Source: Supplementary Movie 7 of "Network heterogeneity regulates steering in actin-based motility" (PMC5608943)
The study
The authors rebuild flat, lamellipodium-like branched actin networks from purified proteins, without cells. A pulsed laser prints arrays of 300 nm spots on passivated glass; the spots are coated with a nucleation-promoting factor (GST-pWA), which activates the Arp2/3 complex. They test how the arrangement of nucleation sites affects network growth.

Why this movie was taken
It compares networks from bar-shaped patterns of the same size (usually 3 × 15 µm) and the same GST-pWA concentration per spot, but with low or high spot density. The standard mix is 6 µM actin (5% Alexa-568 labelled), 18 µM profilin, 120 nM Arp2/3 complex and 25 nM capping protein. The signal is actin fluorescence, apparently in a false-colour intensity scale. Two networks are side by side; they are unlabelled, but the left is probably low and the right high spot density. The pattern is fixed to the glass. The printed clock runs from 0 to 62 min over 32 frames, about 2 min apart; networks are already present at 0 min. No scale bar.

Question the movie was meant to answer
Does the spacing of nucleation spots affect how the actin network grows, and its actin density?

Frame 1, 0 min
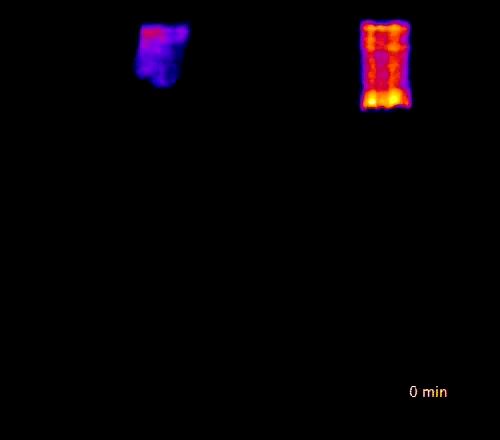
Two branched actin networks are growing from bars of GST-pWA fixed to the glass, rebuilding the core of a lamellipodium without cells. The pWA domains bring actin monomers to the Arp2/3 complex, which starts new filaments as branches on existing ones. Profilin-bound actin feeds the barbed ends, while capping protein stops them within a short distance, so continued growth depends on fresh branching at the spots. In such systems, new actin inserts at the nucleation surface and pushes older network away, making the length of each sheet a record of growth. Bar size and pWA per spot are the same, so the experiment asks whether spot spacing sets actin density and growth rate, although closer spots also put more pWA on the bar.

Both networks are already established. The probable high-density network carries far more actin and is about 1.5 times longer than its sparse neighbour. It is a straight sheet with denser lengthwise bands. A thin actin-rich strip crosses one end, probably filaments still over the pWA, and the strongest signal lies at the other end, which would then be the oldest actin. The sparse network is faint, slanted and ragged at its far end, suggesting uneven growth or a weaker, more deformable mesh. The length difference hints at faster growth, but an earlier start could also explain it; rates need later frames.

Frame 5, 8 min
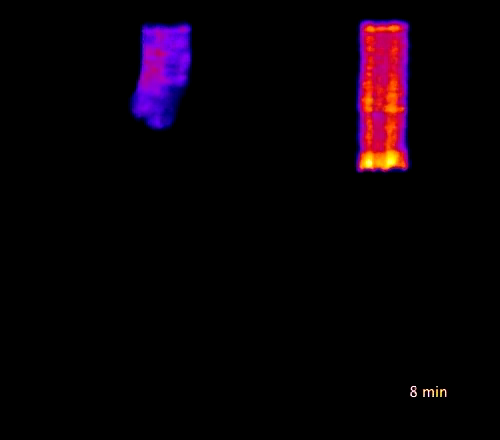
Both networks lengthen by adding new actin at the bars, and the dense one grows about 1.5 times faster. In the dense sheet, a cross-band that began near the bar is carried away as fast as the tip. The network beyond it keeps its length, so insertion at the bar is now well supported. The bright old tip persists, with no visible disassembly. The sparse network likewise carries its ragged end outward, while its newer actin is denser and straighter, suggesting that branching there has become more even.

If the bars are 15 µm wide, growth is roughly 2.5 versus 1.7 µm/min. The rate ratio matches the initial length ratio, making an earlier start unnecessary. Local monomer depletion would tend to slow the denser network, so it cannot explain the difference. Probably, filaments from close spots prime branching at their neighbours and push together, whereas sparse filaments splay into gaps. The larger total of pWA on the dense bar could also contribute.

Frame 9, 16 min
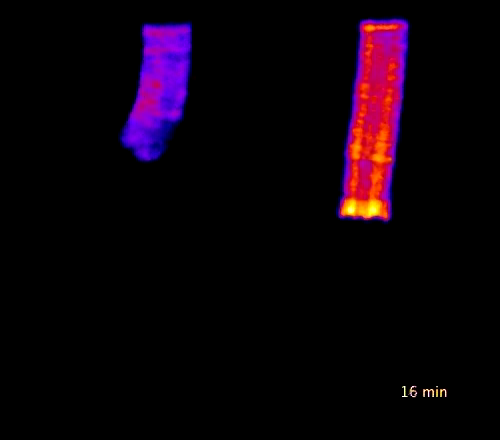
Both networks keep growing by insertion at the bars, and the dense one stays about 1.5 times faster, so the difference is sustained. With 15 µm bars, the rates are roughly 2.0 and 1.4 µm/min, slightly below the earlier interval. If real, this shared slowing could reflect falling actin or Arp2/3 complex in the mix, but it is small. The dense network between the old cross-band and tip still keeps its length and brightness, so it is neither compressing nor visibly disassembling, as expected without added cofilin.

Between 10 and 12 min the dense sheet swings sideways from its bar almost as a stiff plank, while the sparse sheet swings the opposite way, then returns past its earlier position. Such abrupt, whole-body and partly reversible motion suggests passive pivoting of loosely held sheets, not steering by uneven growth. Afterward, the dense sheet adds more upright network at the bar, leaving a gentle bend. Its lengthwise bands continue into new actin, though the right one fades near the bar, so branching remains patterned locally but fluctuates.

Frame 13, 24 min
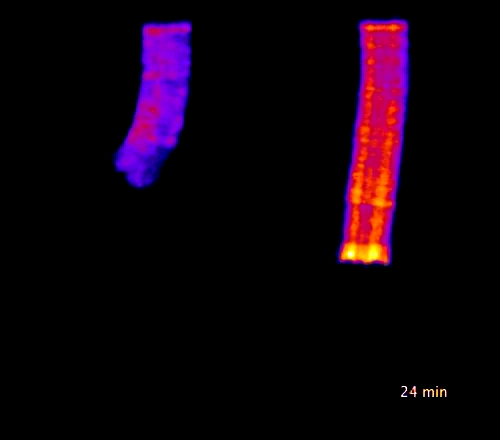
Both networks are still growing by insertion at the bars, but more slowly. With 15 µm bars, they average about 1.8 µm/min for the dense network and 1.1 µm/min for the sparse one. The shared decline makes falling supply in the mix, perhaps of actin monomer or active Arp2/3 complex, more plausible. The newest dense network also carries less actin in its centre and right band than older network, which suggests weaker branching there. Bleaching is unlikely, since the oldest tip stays bright.

Growth is stepwise as well as slowing. The dense sheet advances about 1.5 times farther between 16 and 18 min than in each later step, its cross-band and tip moving together, while the actin strip over its bar dims. The sparse sheet does not share this jump; instead it drops to about half speed from 20 to 24 min, and its own strip brightens. Each change is local to one bar, so transient holding near the bar is likely: actin collects over the spots while the sheet is held and leaves when it is released. The dense sheet is therefore briefly about twice as fast as the sparse one.

The sparse tip swings sideways and partly returns by 24 min, while the dense tip mostly holds its line. This fits a softer or less firmly anchored sparse mesh.

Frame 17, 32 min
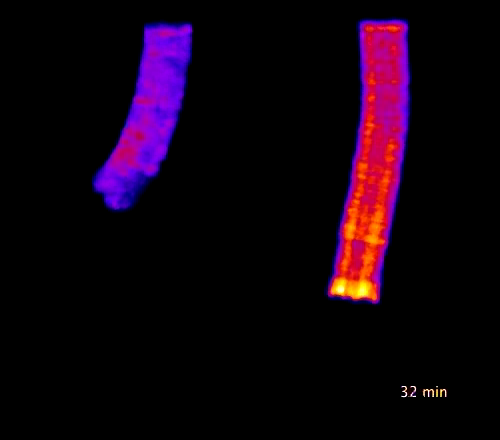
The dense network still inserts actin faster than the sparse one, but its lead narrows to about 1.3-fold, with averages near 1.5 and 1.2 µm/min if the bars are 15 µm wide. The dense network keeps slowing, whereas the sparse one breaks its hold: between 24 and 26 min it advances about twice as far as in each of the two steps before and briefly outruns the dense sheet. Its bar strip dims over the same minutes, as expected if actin held over the spots is carried off. It then advances unevenly and slows again by 32 min.

The dense cross-band and tip travel together, and a dense patch in the sparse sheet keeps its distance from that sheet's end, so growth remains at the bars and older network is neither stretching nor visibly disassembling. In the newest dense network even the left band thins near the bar, as expected if falling monomer or active Arp2/3 complex weakens branching. It remains denser than its sparse neighbour.

Both sheets now curve the same way, the sparse one more strongly, mostly between 26 and 30 min and without springing back. The dense sheet bends toward its stronger band, yet its two bands leave the bar at the same speed, so unequal growth is unlikely to cause the bend. Passive drift or uneven attachment is more likely, with the sparse mesh probably more flexible.

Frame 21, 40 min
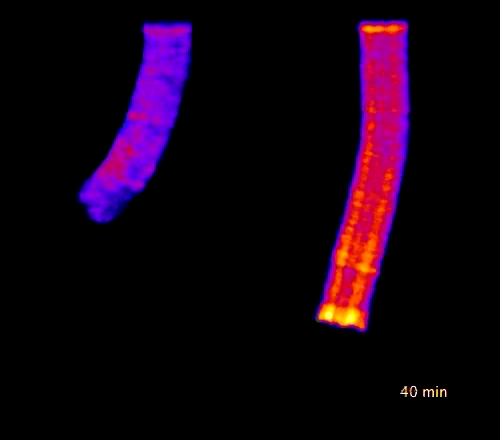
Both networks keep growing from their bars, but the supply-limited slowdown continues: the dense sheet now adds about 1.2 µm/min and the sparse one about 0.75 µm/min if the bars are 15 µm wide. The dense network's lead is thus about 1.6-fold again, within the swings produced by stepwise growth.

The dense network now goes through a hold and release of its own. It slows progressively to 38 min, when it moves at little more than half its pace at 32 to 34 min, and then jumps forward by 40 min. The jump is clear at the tip and weaker, but present, in marks near the bar. Meanwhile the actin-rich strip over its bar, present from the start but dim at 32 min, brightens steadily and stays in place while older marks travel away. Network just beyond it remains sparse, so this is not simply a denser band being exported. Filaments may pile up over the spots while the sheet is held, or pWA may hold more of them back; fluorescence cannot separate these. The sparse strip brightens only slightly.

The sparse sheet bends further, as expected of a flexible mesh. The dense tip swings the same way until 38 min, then partly returns as the sheet jumps forward, so part of the tip's motion is passive straightening rather than new growth.

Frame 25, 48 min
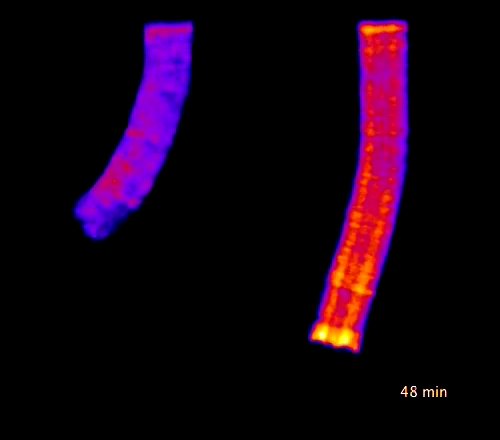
Both networks still grow from their bars, but the dense sheet's speed advantage is shrinking. If the bars are 15 µm wide, it averages about 0.9 µm/min while the sparse sheet keeps about 0.7. Most of the dense sheet's slowing falls after 44 min, when marks in both networks leave their bars at nearly equal speed. Shared depletion alone does not explain it; the dense network may deplete its surroundings more, or be held back locally while the sparse sheet moves freely.

The dense network made since 40 min is regaining actin: two lengthwise bands of bright patches reappear behind the bar, in line with the older bands. If branching falls less than elongation, each micron of slower-growing network holds more filament, which may explain this. The alignment suggests lasting differences in activity along the bar. The dense nucleation strip persists, and the sparse one becomes brighter from 42 min and stays so. The oldest tip stays bright and intact. Both sheets keep their bend, drifting only slightly sideways.

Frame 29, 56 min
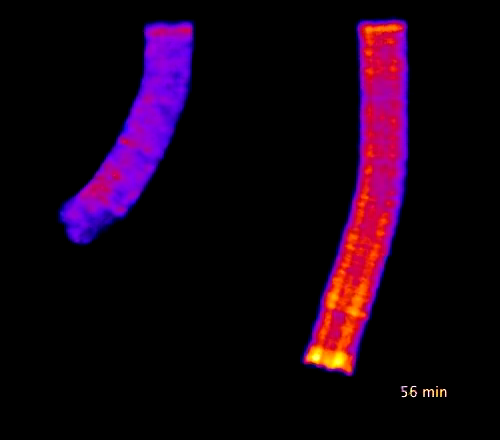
The dense network keeps inserting actin at its bar, and its speed advantage has returned. Assuming 15 µm bars, it averages about 0.9 µm/min and the sparse network about 0.55. The dense advance is uneven: between 48 and 50 min the tip and old cross-band move nearly twice as far as in most later steps, while marks nearer the bar gain more modestly. No gap opens behind them, and the network keeps its length to within about one per cent. The late slowing at 44 to 48 min was therefore probably in part a temporary hold near the bar, followed by release, with some straightening of the sheet adding to the tip's jump. The sparse sheet also moves fast up to 50 min and then falls to about half that pace, so the lead returns largely because the sparse network slows.

After 50 min the dense rate is about 0.8 µm/min and the sparse rate about 0.45, consistent with continued depletion. The dense network's two bands still extend as separate bright patches, so local branching differences persist. The sparse sheet bends further, while the dense tip stays bright, with no sign of disassembly.

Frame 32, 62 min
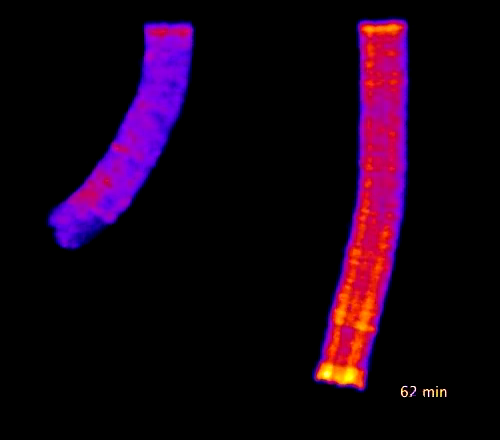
Both networks are still inserting actin at their bars when the movie ends, at about 0.65 µm/min (dense) and 0.45–0.5 µm/min (sparse) if the bars are 15 µm wide. Paired patches in the dense network move away from its bar fairly steadily, with no new hold-and-release step. Each network grows at roughly a third of its early rate or less, yet the dense one keeps about a 1.4-fold lead, as expected if a shared, shrinking supply limits both without erasing the effect of spot density.

The dense tip swings partly back as the sparse sheet bends further. Marks near the dense bar advance steadily, so this is passive pivoting, and the opposite directions argue against one flow carrying both. The nucleation strips persist, perhaps slightly brighter, and the oldest actin stays intact.

Closer spots thus made a denser, longer sheet, about 1.5 times its neighbour's length. Cooperation between neighbouring spots remains the probable reason, but total pWA per bar differs too, so this pair alone cannot isolate spacing.

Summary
The two sheets are branched actin networks assembled at fixed bars of GST-pWA, without cells. pWA activates the Arp2/3 complex to branch new filaments, profilin-actin feeds their barbed ends, and capping keeps them short, so growth depends on renewed branching at the bar. Marks in the actin move away from the bars while older network keeps its length, showing insertion at the bars.

From 0 min the probable high-density network is denser and longer. If the bars are 15 µm wide, early growth is about 2.5 µm/min for dense and 1.7 for sparse, falling by 62 min to about 0.7 and 0.45–0.5. This shared slowing probably reflects falling supply. The dense network's lead averages near 1.5-fold but swings as each sheet grows in steps: the sparse one is held at 20–24 min and released at 24–26 min, and the lead disappears at 44–48 min. Newly made dense network carries less actin around 16–40 min, then partly recovers. An actin-rich strip lies over the dense bar throughout, dims at times and brightens again from 34 min; the sparse strip stays brighter from about 42 min. Both sheets pivot and bend, the sparse one more. The oldest actin persists to 62 min.

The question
Yes, within this pair: the probable high-density pattern makes a network that grows about 1.5 times faster overall and carries clearly more actin throughout. The frames at 0, 16, 32, 48 and 62 min show both effects, and the final sheet is about 1.5 times longer than its neighbour. Because marks leave the dense bar faster over most of the movie, this is not just an earlier start.

The movie answers partly. The panels are unlabelled, only one pair is shown, and closer spots also raise total pWA per bar, so spacing is not isolated. More actin does not by itself mean faster growth: in another movie of this study (Supplementary Movie 6, conditions not labelled), the brightest of three sheets grows slowest. Cooperation between neighbouring spots is a plausible mechanism, but individual filaments are not resolved.

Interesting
First, the strip over each bar gains actin when the sheet advances slowly and loses it when the sheet jumps, on both bars. Probably filaments keep assembling over the spots while the network is held, then leave with it. The link is clear; what holds the sheet is unknown. Faster imaging with labelled Arp2/3 complex, or changing the coating that limits sticking, would test this.

Second, the dense sheet's two lengthwise bands contain bright patches, some paired at equal distances from the bar (62 min). The bands suggest lasting differences in branching along the bar; pairing suggests both sides fluctuate together, perhaps during hold-and-release. I am moderately sure of the bands, less of the pairing. Fluorescent pWA and faster imaging would help.

Third, both sheets leave their bars nearly straight but curve farther away, toward their stronger side. Differences in nucleator density within a pattern are reported to steer such networks (PMC12203972), but here the two sides of each sheet leave the bar at equal speed, so passive drift or uneven attachment seems likelier, though unproven. Controlled flow, or rotating the pattern within the chamber, could test this and compare mesh stiffness.

